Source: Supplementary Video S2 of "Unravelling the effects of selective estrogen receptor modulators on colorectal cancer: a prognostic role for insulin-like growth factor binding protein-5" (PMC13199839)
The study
The authors treat human colon cancer cell lines with estrogen or 27-hydroxycholesterol, or silence estrogen receptor beta (ERβ) with siRNA, and measure proliferation, movement and protein levels.

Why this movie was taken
It is one of two recordings of a wound healing assay in HCT-116 cells, comparing control with ERβ siRNA. Cells were seeded in silicone inserts and transfected; the insert was removed after 24 h, leaving a gap. The supplement does not say which condition this file shows, so control or knockdown is unsure. Single panel: label-free digital holographic imaging (HoloMonitor), drawn as a tilted 3D surface. Colour is the height scale printed at left, from green (-2.8 µm) through dark red to white (18.3 µm). The paper reads green as areas without cells, red as cell areas, and white as dense areas beyond the detection limit. Scale bar 200 µm. 97 frames over 24 h, so about 15 min apart if evenly spaced (inferred); no clock is printed.

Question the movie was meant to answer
How do the cells and the gap change over 24 h, and does ERβ silencing make a difference?

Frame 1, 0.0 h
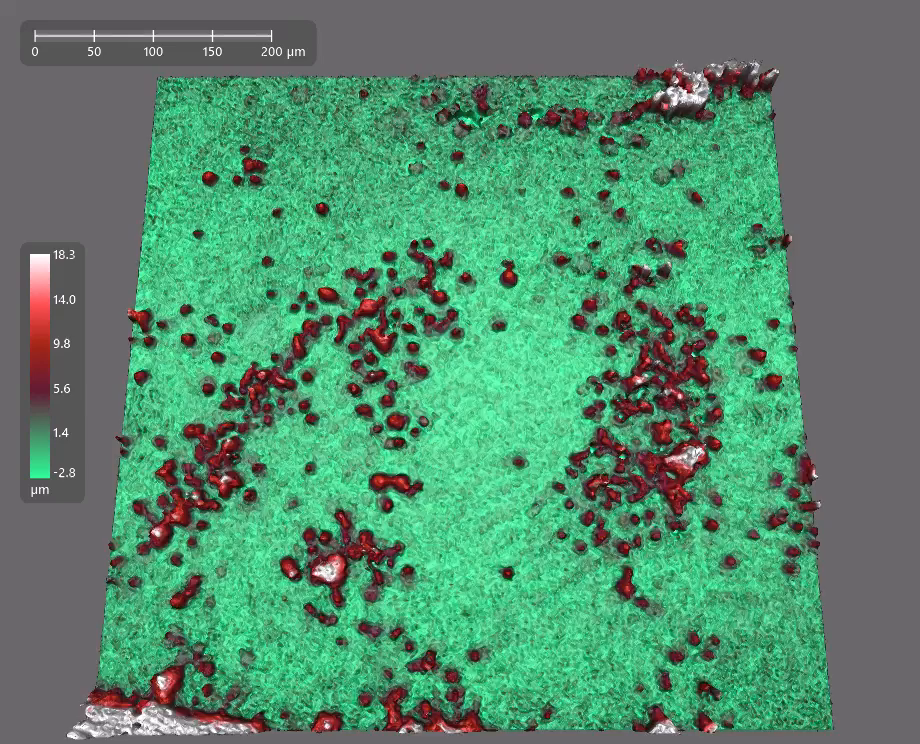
HCT-116 cells are epithelial colon cancer cells that hold to neighbours through E-cadherin junctions and tend to grow as compact islands. In a gap assay they normally fill free space by spreading actin-driven protrusions onto the substrate, moving out as loosely joined groups, and dividing, roughly once a day in culture. The experiment asks whether losing ERβ, a nuclear receptor often described as restraining growth in colon cancer, alters that behaviour. Whether these cells carry the siRNA is unknown, and this movie alone cannot show an ERβ effect.

The view lies mostly inside the gap, and the dense cell layer is barely in it. A thick mass, too tall for the height range, occupies about 150 µm of the near-left edge and is probably the edge of that layer; a smaller tall mass at the far right could be the opposite margin or a loose aggregate. The roughly 200 compact, rounded cells between them, single or in short chains and mounds about 5-10 µm tall or more, have hardly spread, so they are probably cells shed into the gap by insert removal or transfection stress. In companion recordings of this assay, tall continuous margins likewise bound a gap strewn with rounded cells. The empty corridor 100-150 µm wide between clusters is therefore probably a space among loose cells, and not the wound.

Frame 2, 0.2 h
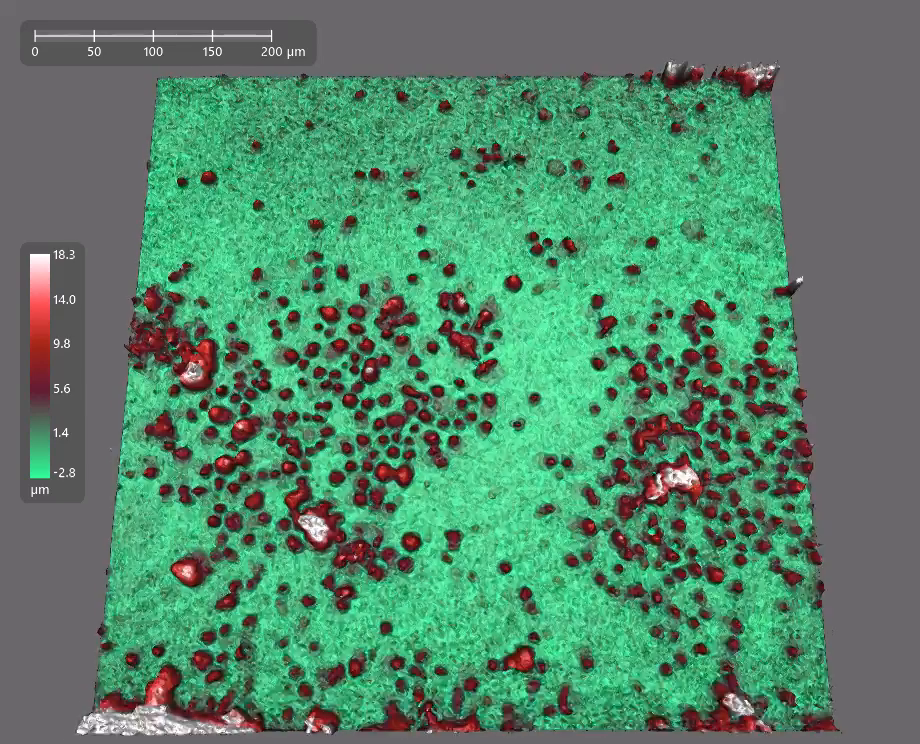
The cells have been redistributed far faster than HCT-116 cells can crawl or divide, so this is probably passive resettling rather than wound closure. The chains and clumps have largely given way to many separate, evenly scattered rounded cells, and areas that were bare behind the clusters are now populated; the number of distinct bodies rises from about 200 to over 300. Crawling would carry these epithelial cells only several micrometres in about 15 min, and a cell cycle takes most of a day, so neither explains the gain. Loosely attached or suspended cells probably drifted and landed after the insert was lifted or the dish moved; clumps coming apart would also raise the count. A touching pair and a tall single cell keep their places, so the field itself has not shifted.

The cells remain compact, with no broad spreading, and the space between the clusters stays mostly open. The thick mass at the near-left edge is still there and has not visibly advanced, so the dense layer has not begun to move.

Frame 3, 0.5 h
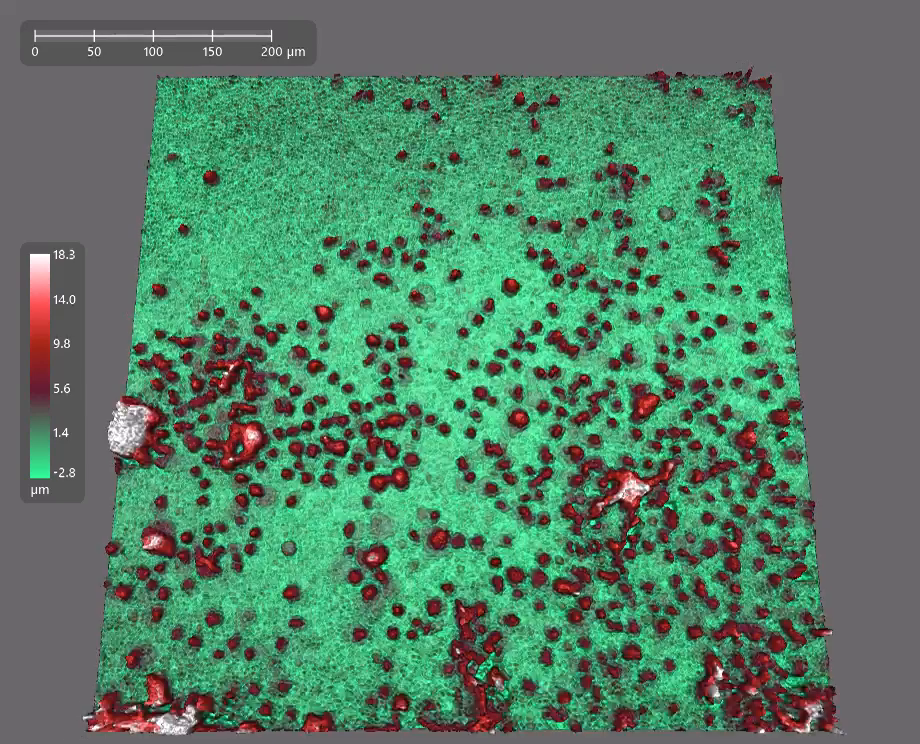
The cells are still being rearranged too fast for migration, so the filling of the space between clusters is not wound closure. Dozens of separate, rounded cells now occupy much of it, tens of micrometres inside the earlier right-hand cluster, while part of the left population has thinned; nearly 400 bodies are now in view, against over 300 a quarter of an hour earlier. Crawling in about 15 min could not carry them that far, and they form no advancing sheet or broad protrusions.

A few landmarks, including a touching pair left of centre and several isolated tall cells, have kept their places, which argues against a simple shift of the whole field. Probably some cells are anchored through integrin adhesions while weakly attached ones drift, settle or roll. The large mound left of the former open space is gone and another has appeared at the far left edge, as loose aggregates carried by fluid might do.

The number of cells in the field is therefore set by settling and drift at this stage, so it cannot be read as migration, proliferation or an ERβ effect.

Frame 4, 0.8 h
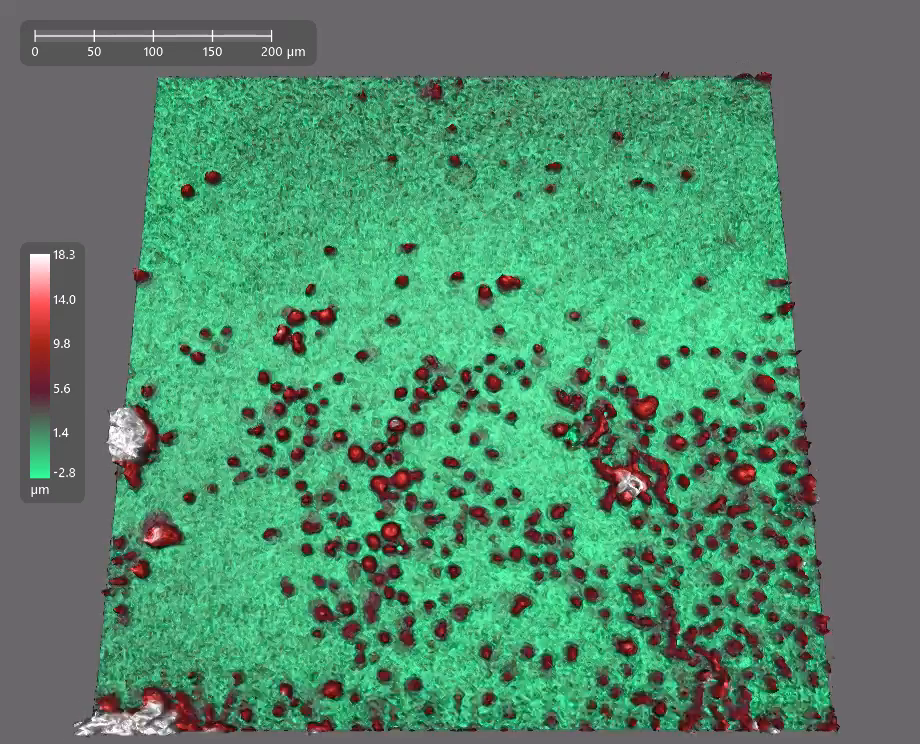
The population now separates into two groups: a minority that holds its place and a loose majority that is still being swept around. The touching pair, the branched mound to its right, the large far-left mound and several tall single cells keep their positions, so the field itself has not moved. Around them, about a third of the small, low bodies have gone, most completely from the far side of the field and from the left flank, leaving the remainder densest in the near half and toward the right. A ring-like clump on the left has also vanished. No sheet advances, and crawling could not empty such areas in about 15 min.

The stationary cells probably have integrin adhesions. The mobile ones may be unattached, dying or dead after transfection and insert removal, carried by fluid; their viability cannot be judged here. If so, cell-covered area at this stage overstates the population able to migrate.

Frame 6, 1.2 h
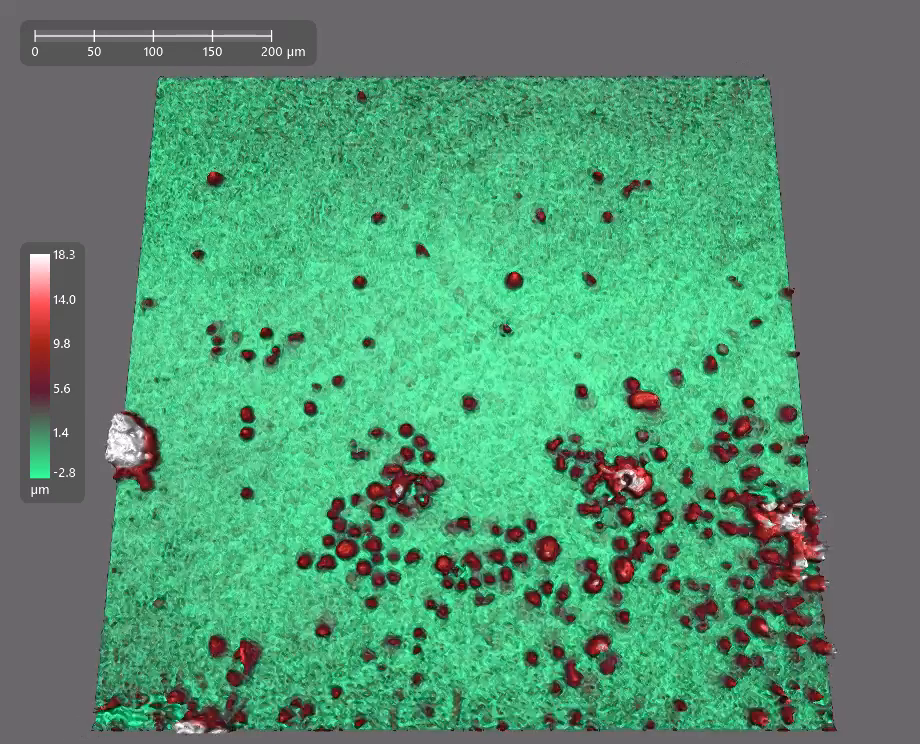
The loose cells are now leaving or collecting into islands, so the covered area shrinks and the gap does not close. The field loses many small, separate cells, mostly from the middle and near left, while the survivors crowd around places that were already occupied. The touching pair holds its position until 1.0 h, and by 1.2 h a taller, irregular clump sits there. The branched mound, the bilobed cell beside it and the far-left mound also persist, while clumps at the right edge have become a taller, more compact aggregate.

Fluid probably carries weakly attached cells until they meet an anchored one, and E-cadherin contacts may then hold them. Gentle currents sweeping debris together could look the same. Active clustering by crawling is less likely at these distances and speeds. A tall body near the left edge has disappeared, so height does not reliably mark firmly attached cells. No cell visibly spreads or divides.

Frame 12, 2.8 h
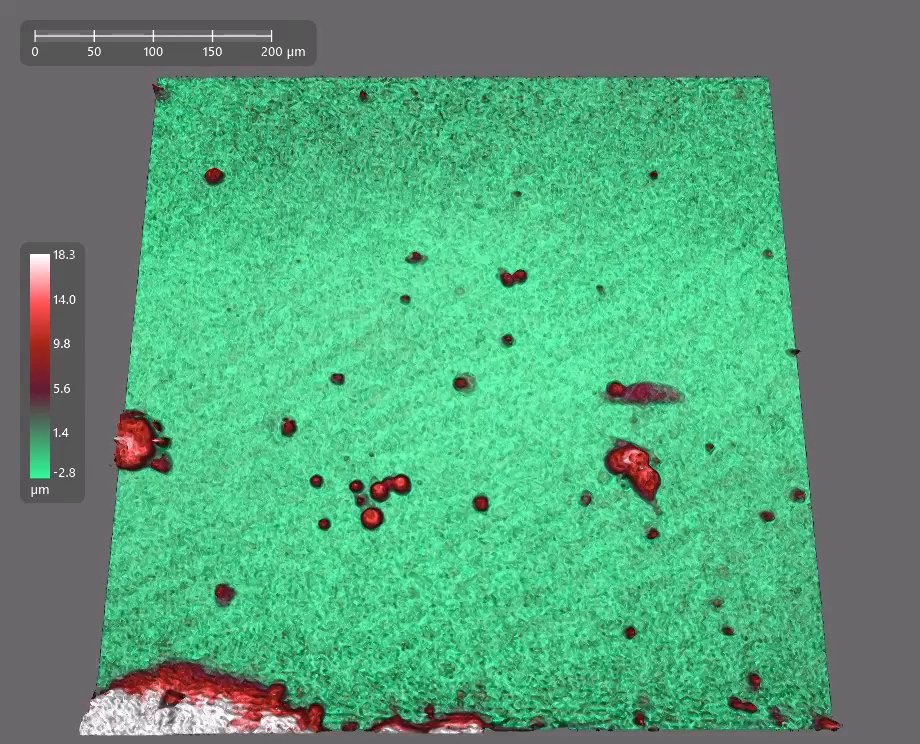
The loose population largely washes out or moves away, from about 150 bodies to about 30, and the anchored remnant shows its first convincing active behaviour: spreading. Small bodies disappear throughout the interval, and the left island shrinks to a few rounded cells, so most contacts there were weak or temporary.

The bilobed cell above the branched mound lowers from about 1.8 h, pushes out short extensions, then becomes a flat spindle roughly 60 µm long, with a small round body still at one end. Actin-driven protrusion and new integrin adhesions probably pull it down. The mound below becomes smoother and elongated, with a tapered tail, suggesting compaction by cell-cell adhesion and contractility. A tall mid-field cell that has kept its place since the start is replaced at 2.2 h by two smaller bodies, which stay together to 2.8 h. Division fits that better than a passing neighbour.

The thick mass at the near-left edge, hardly visible at 1.2 h, advances from about 1.5 h at roughly 20 µm/h and lengthens along the edge. Proliferation could not do this alone; piled cells flattening and pulling outward together is likely. The gap itself is still almost wholly open.

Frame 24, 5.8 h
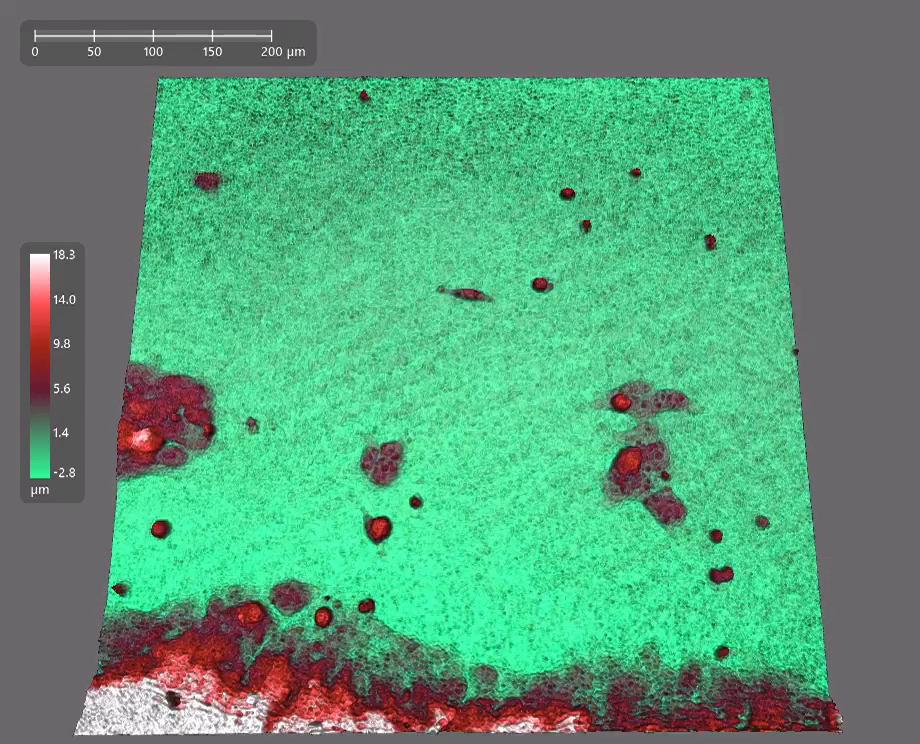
The anchored cells have switched from holding on to actively spreading, and a real multicellular front now advances from the near edge. Its thick mass thins forward into a low, ragged margin that extends along the whole edge, moving roughly 50-90 µm in 3 h. That is plausible for piled cells flattening and pulling outward together, so this is probably the wound margin.

The far-left mound, apart from one brief dip, stays above the height range, then from about 4.2 h sinks and widens into an island with individual cells visible. The mid-left chain merges by 3.8-4.2 h, then flattens into a lobed group, and the right mound does likewise. Probably new integrin-matrix adhesion and actin protrusion overcome cell-cell cohesion, much as a droplet wets a surface. A baseline shift may exaggerate the thinning, but not the larger footprints.

The mid-field pair flattens by 3.2 h and draws out into a spindle that by 4.5-5.0 h is clearly two cells joined end to end by a thin bridge; by 5.8 h they have separated. Two equal cells from one anchored cell, spreading in opposite directions, are what daughters completing a division would do. Division does not explain the larger gains in cover, which come from flattening.

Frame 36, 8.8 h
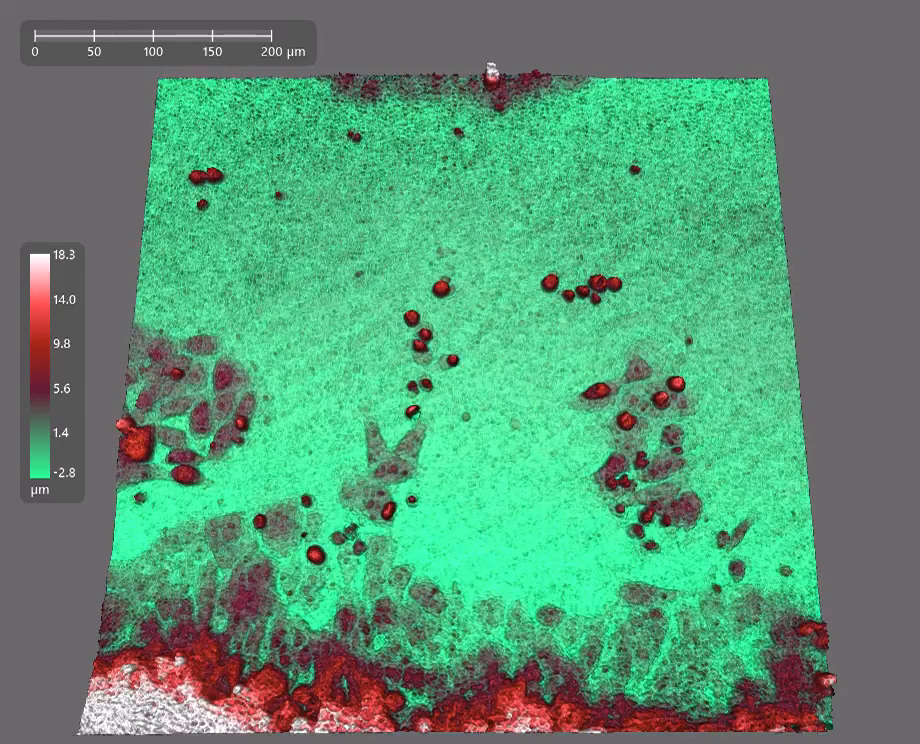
The wound edge is now closing as a collective sheet, fed at least partly by the thick mass behind it, which thins as low, spread cells extend ahead. The near margin advances about 40-65 µm in 3 h, fastest on the left, and a second multicellular margin enters from the far edge after about 7.2 h, so the gap is bounded on both sides of the field.

A tall single cell ahead of the near front rounds up by 6.8 h, flattens by 7.2 h, then bridges the sheet and the small mid-left group by 8.8 h. That group resolves into three cells by 7.0-7.5 h, two of them pointing away from the approaching front, probably led by actin-driven protrusions. The left island loosens into separate cells. Holes appear within the sheet at 7.2-8.2 h but fade by 8.5 h as the height baseline shifts back, so they do not show tearing.

The far-left anchored cell ahead of the far margin rounds up at 8.2-8.5 h and is a touching pair in the same place at 8.8 h, a good candidate for mitosis. Elsewhere in mid-field, new rounded bodies appear too abruptly for crawling, so loose cells still drift.

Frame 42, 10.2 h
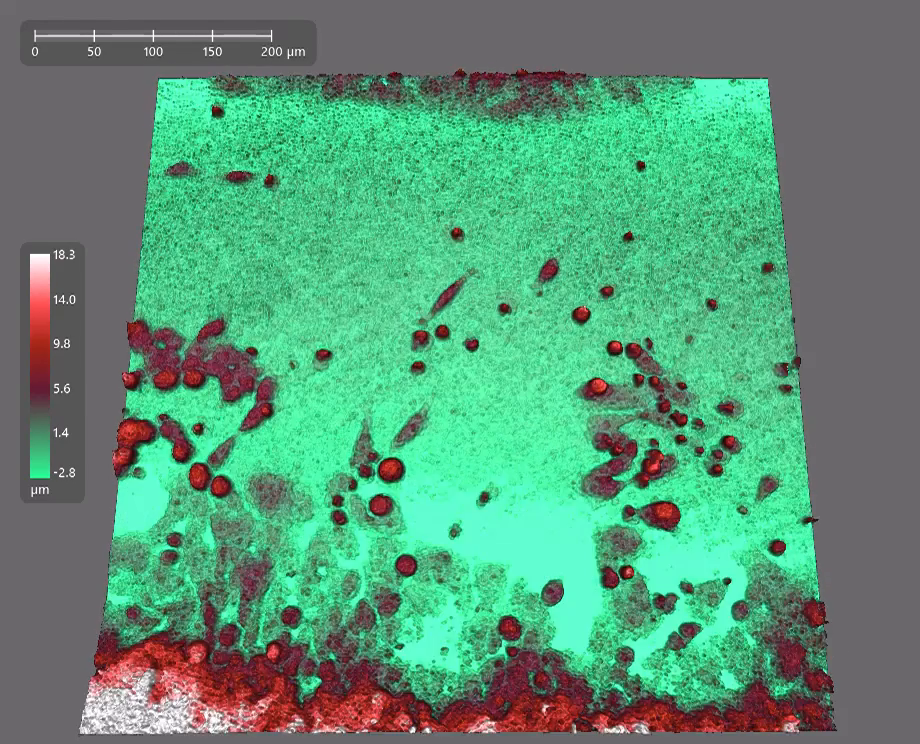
The near front keeps closing the gap at about 15 µm/h in its middle stretches, while its leading cells break into lobes. On the left, flat cells now reach the island's lower side. On the right, one cell stretches ahead from about 9.5 h and joins a lobe to the right group, while a cleft opens behind it from 9.8 h, probably because traction outpaces junctional cohesion.

The mid-left group scatters: its two pointed cells are separate spindles by 9.8 h. A rounded mid-field cell also flattens into a spindle from 9.8 h, and a smaller one near it begins to stretch. The upper-left pair lowers and spreads end to end by 9.0-9.5 h, then its cells part by 9.8-10.0 h, as daughters completing a division would. The left island does the opposite, drawing its flat cells into a taller arc around bare substrate, probably by actomyosin contraction.

Large, smooth round cells appear in and near the sheet, possibly in mitosis, though no cleavage is visible. Small bodies crowd the right group, then partly clear, so loose material still drifts. The far margin broadens modestly.

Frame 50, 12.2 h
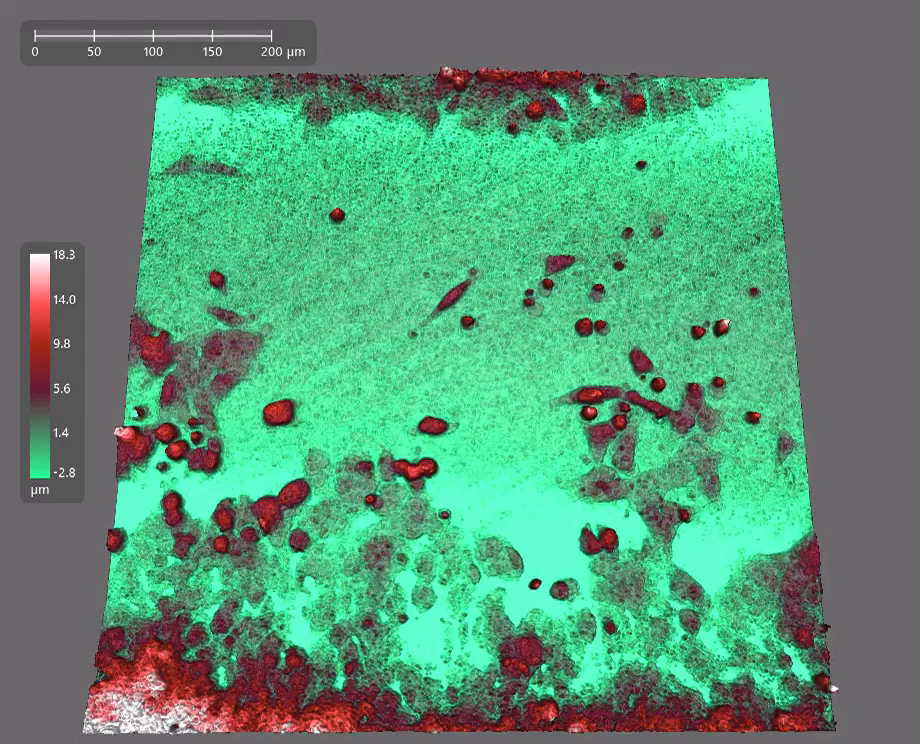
The near sheet keeps spreading, and on its right flat cells now form an almost continuous bridge into the loosened right group. The thick near-left mass keeps thinning, consistent with piled cells feeding the sheet. The far margin broadens into a cell-resolved band, so closure is now clearly two-sided.

On the left, the front loses contact as one of its edge cells rounds up. A large flat cell lies there until 11.5 h; by 11.8 h a single tall sphere stands in its place, ringed by bare substrate, and by 12.0-12.2 h it is a lower, lobed body. Mitotic rounding followed by division fits this well: at mitotic entry cells disassemble their focal adhesions and withdraw their margins (PMC9106588). Drifting rounded cells nearby make the daughters hard to identify. A bare band now separates sheet from island, whose contracted arc meanwhile opens and flattens, so that contraction was temporary.

The mid-field spindle barely moves in 2 h: it is elongated without migrating effectively. The upper-left pair stretch until they touch end to end again, so their separation was also temporary.

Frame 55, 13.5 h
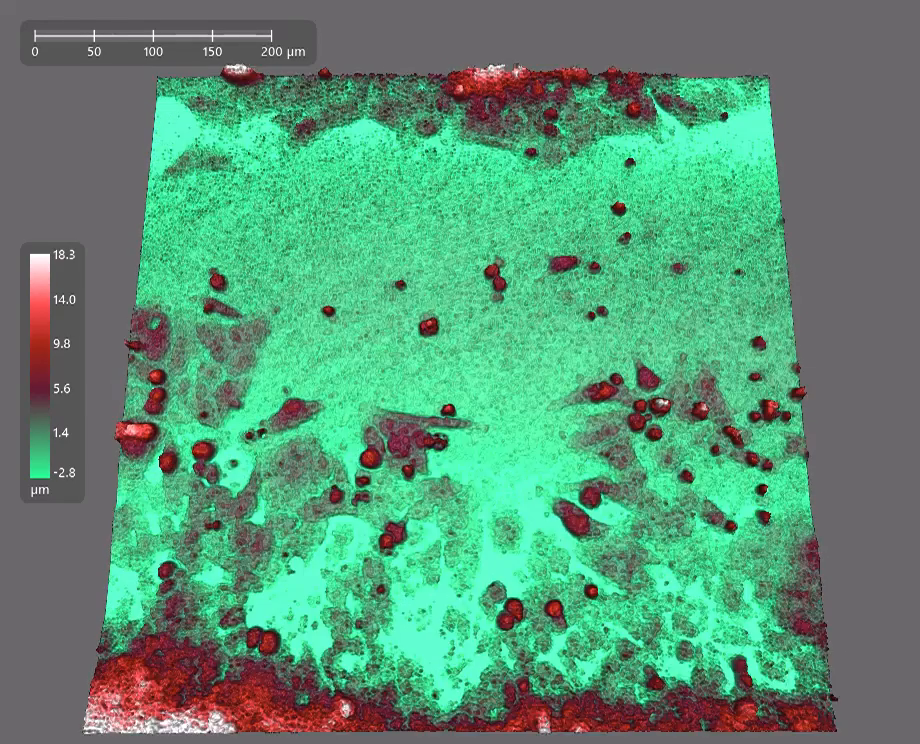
The sheet recovers the contact it lost on the left, as rounded cells flatten and spread into the gap. By 12.5 h low cells replace the tall two-lobed body, and by 13.0-13.2 h one sends a pointed protrusion toward the island. By 13.5 h flat cells largely bridge the bare band, so that break was temporary.

The isolated tall cell ahead of the front stays in place but becomes lemon-shaped, then low and broad, probably through actin protrusion and new integrin adhesions. Beside it, an oval cell stretches into a thin rod, and a clump at the front fans out to meet it. The right group also sends tapered lobes into the intervening space, and the far margin advances modestly.

The mid-field spindle is replaced by one tall round cell at 12.8 h and a touching pair by 13.0 h. This sequence fits mitotic rounding and division well, although drifting cells remain abundant and could mimic it. Bare patches behind the front still change with the height baseline, so they are weak evidence for tearing.

